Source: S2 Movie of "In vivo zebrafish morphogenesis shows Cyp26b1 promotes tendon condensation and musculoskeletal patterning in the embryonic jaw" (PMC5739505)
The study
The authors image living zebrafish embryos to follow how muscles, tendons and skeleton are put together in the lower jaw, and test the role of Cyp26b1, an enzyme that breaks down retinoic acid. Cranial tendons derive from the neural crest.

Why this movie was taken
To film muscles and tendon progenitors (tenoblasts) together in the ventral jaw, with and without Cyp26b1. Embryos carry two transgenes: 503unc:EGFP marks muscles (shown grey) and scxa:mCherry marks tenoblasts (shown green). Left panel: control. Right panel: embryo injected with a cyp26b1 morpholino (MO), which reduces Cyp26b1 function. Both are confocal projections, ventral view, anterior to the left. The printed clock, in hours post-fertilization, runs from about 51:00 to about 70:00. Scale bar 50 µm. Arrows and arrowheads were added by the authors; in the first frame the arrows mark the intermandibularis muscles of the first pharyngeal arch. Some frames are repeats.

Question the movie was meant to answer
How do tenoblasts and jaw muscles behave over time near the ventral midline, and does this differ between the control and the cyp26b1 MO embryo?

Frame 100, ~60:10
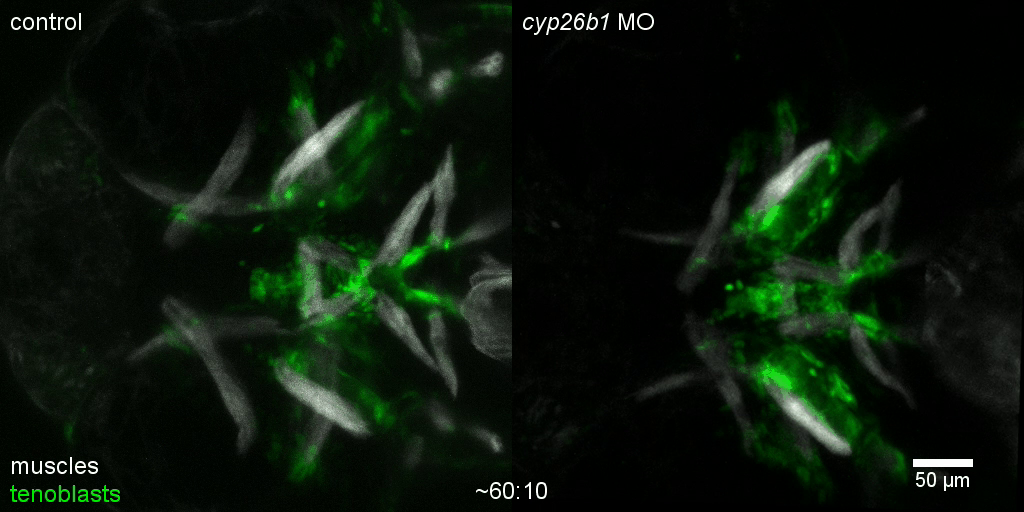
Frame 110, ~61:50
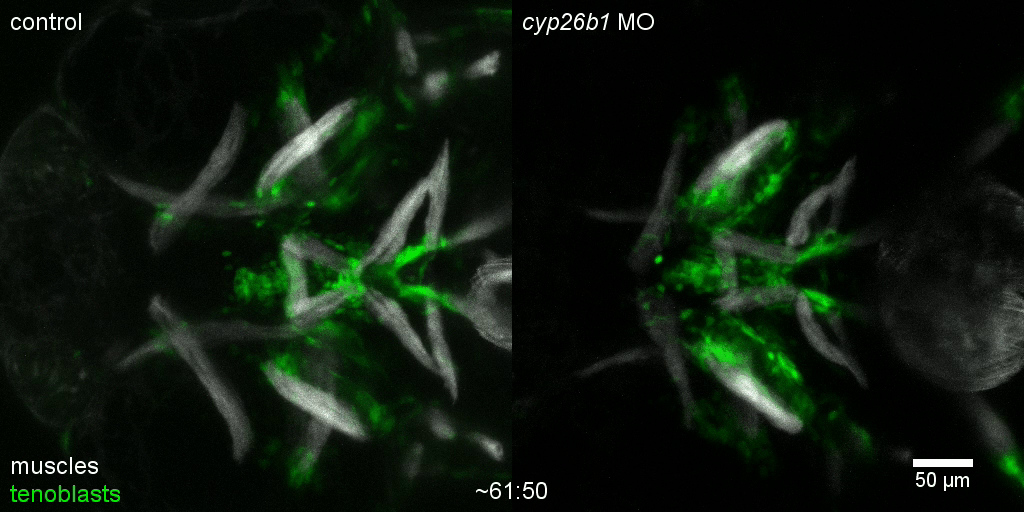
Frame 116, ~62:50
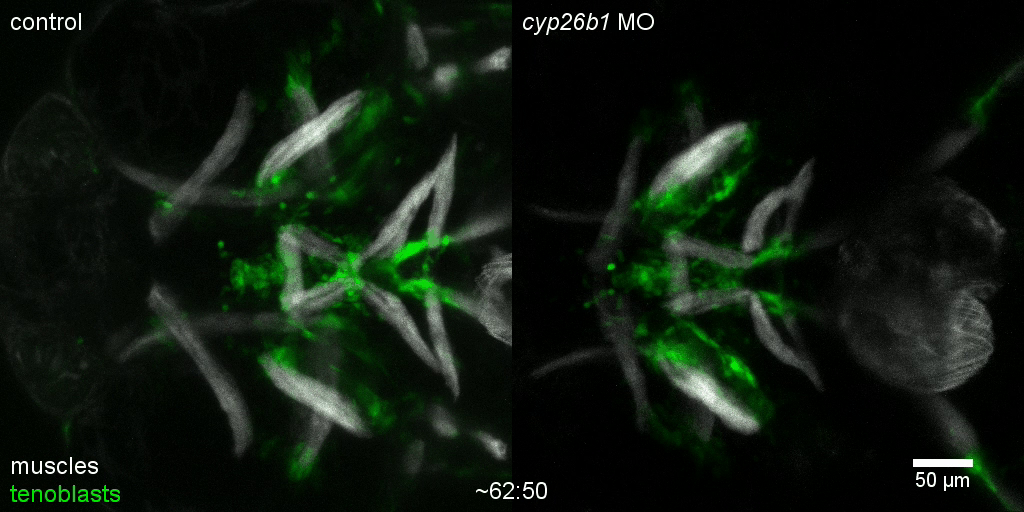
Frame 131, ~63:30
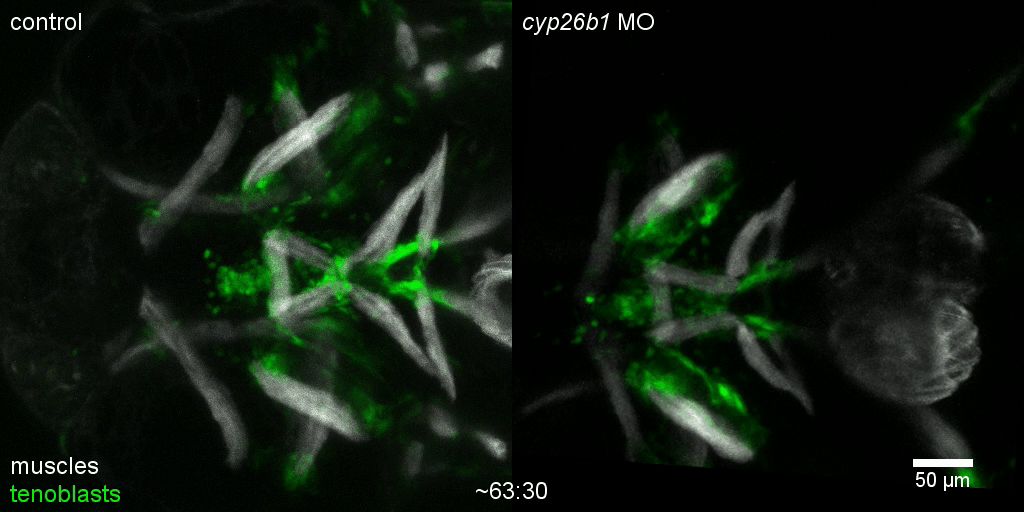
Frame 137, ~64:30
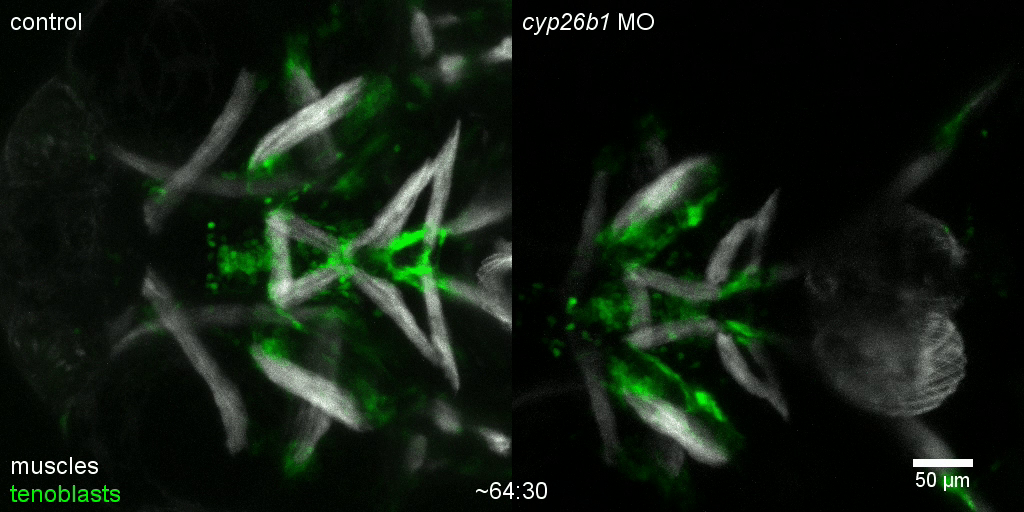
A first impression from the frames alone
Hub and rear-arm tenoblasts separate along the body axis in the control but stay adjacent in the morphant. Seen: at about 60:10 the control's rear arms radiate almost directly from the hub, but by 67:00-70:00 a space with only weak tenoblast signal lies between hub and arms. In the morphant each arm still starts at or very near the intermandibularis-interhyoideus junction at 70:00. Inference: two tendon primordia that begin as one continuous field may be pulled apart by forward jaw growth. In the morphant they may fail to segregate, leaving the first-arch muscle tip nearly in line with the prospective sternohyoideus tendon. This is a front-to-back defect, separate from the failure to meet at the midline.

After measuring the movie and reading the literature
Jaw tendon gap is mostly set early
In one normal fish jaw the two tendon-forming cell groups were already 24-33 micrometres apart by 57 hours and changed little afterwards, whereas in one embryo with reduced Cyp26b1 the rear tendons stayed pressed against a jaw muscle's tip, as the authors reported.

In the zebrafish lower jaw, tendon progenitors gather at a front hub, where first- and second-arch muscles meet, and in two rear arms, the future sternohyoideus tendons. The first reader thought hub and arms begin almost joined at 60 hours in the control, are drawn apart by 70 hours, and stay adjacent when Cyp26b1 is reduced.

First, the limits. The movie has one embryo per condition, in projection. The claim needs 3D stacks, cell tracing and more embryos; none is available, and S1 has no tenoblast label.

In the control a gap was present at 76 of 76 distinct time points from ~56:50, 24-33 um wide. It was already dark at 60 hours. Some measurements favour the reader: after 60 hours the gap widens by about 6 um on a linear fit, and by about 9 um for the upper arm. The lower arm narrows by about 3 um, and the late median (31.7 um) is close to that before 60 hours (28.3 um). The measure recovers artificial shifts of 5-15 um. So a small late widening is possible, but the separation itself is earlier. The stronger visual impression probably comes from the arms brightening and the hyohyal mass forming behind them. The front muscle triangle lengthens by ~17 um meanwhile; whether growth contributes to the small widening is untested.

In the morphant the arms lie within 6 px (5 um) of the first-arch muscle tip through 70 hours, as the reader said. That junction is not the hub, however. The loose midline tenoblasts lie further forward. No gap separates them from the arms at 29 of 29 time points before 62 hours; one does at 11 of 11 at 63-65 hours and 10 of 10 after 68.3 hours. Cells parting, reporter fading, or muscle tips advancing past the cells would all look like this.

The source paper reports the main finding. Anterior and posterior tenoblasts are segregated by at least 60 hours; morphants keep a contiguous mass; connections between the intermandibularis posterior muscles and the sternohyoideus condensations persist. Figure 9 shows separation at 54 hours, wider at 60, filled by cyp26b1-expressing non-tendon cells. Supplementary figure 4 shows hub ventral and arms dorsal; supplementary figure 3 shows them close in projection, which cautions against absolute distances. Blocking Cyp26 enzymes before, but not after, 60 hours disrupts the junction. The related scxa mutant also has overextended first-arch muscles.

The failed segregation is thus supported and already published; the growth-driven timing is not supported. What remains is a time course from two embryos.

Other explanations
1. Forward jaw growth pulls one field apart at 60-70 h (first reader). FOR: the front muscle triangle lengthens by ~17 um and the gap by ~6 um. AGAINST: gap exists at 76 of 76 time points from 56:50, the before-60 h median (28.3 um) nearly equals the late one (31.7 um), and the two sides disagree in sign. As main cause of the separation 0.05; as a contributor to the small late widening 0.3. Stretching before 57 h not measured.
2. Projection, tilt or depth. FOR: hub is ventral, arms dorsal; panels drift, the morphant runs off frame. AGAINST: slices and fixed mutants also show less segregation. As main cause of the genotype difference 0.1; likely affects absolute distances.
3. Display scaling or grey muscle masking green. AGAINST: the morphant clearing remains in non-muscle pixels at a fixed threshold. 0.05 for the control, 0.15 for the morphant clearing.
4. Morphant clearing is reporter fading or muscle tips advancing past the cells, not cells parting. FOR: forward signal falls from 171 to ~82 between frames 100 and 146; authors say tips extend past these tenoblasts. AGAINST: forward mass brightens again late. No cell tracking; 0.6 for this sub-question.
5. Morpholino off-target effect. FOR: muscle defect looks milder in the S1 mutant. AGAINST: authors state the dose recapitulates b1024 and mutants also lose segregation. 0.1.

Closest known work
Nearest: PMC5739505 (opened), the source; same segregation and its failure on cyp26b1 loss. Left as new: only a measured time course in one control and one morphant. PMC6662971 (opened at passages): scxa mutants have IMP overextension (8/8) and an ectopic sternohyoid tendon extension attracting overextended fibres; different gene, fixed stages. PMC7707851 (opened at passages): retinoic acid controls tendon condensation and muscle segregation in mouse eye muscles; other organ, loss rather than excess. PMC12891946 and PMC12912267 (opened at passages): zebrafish cranial tendon cell types; no matching result in the passages read. Other search hits not opened.

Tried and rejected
Hub brightest point and arm peak as landmarks: both jump between structures; the arm peak would fake a ~15 um separation. Early back-tracking: no clear control arms, so no width quoted before frame 58. S1 as a repeat: no tenoblast label. My first wording 'does not move further apart' was too strong: all 76 time points show ~6 um mean widening after 60 h, with opposite signs on the two sides. 'Triangle doubles while gap is constant' was replaced by the 60-70 h comparison (+17 um versus +6 um).

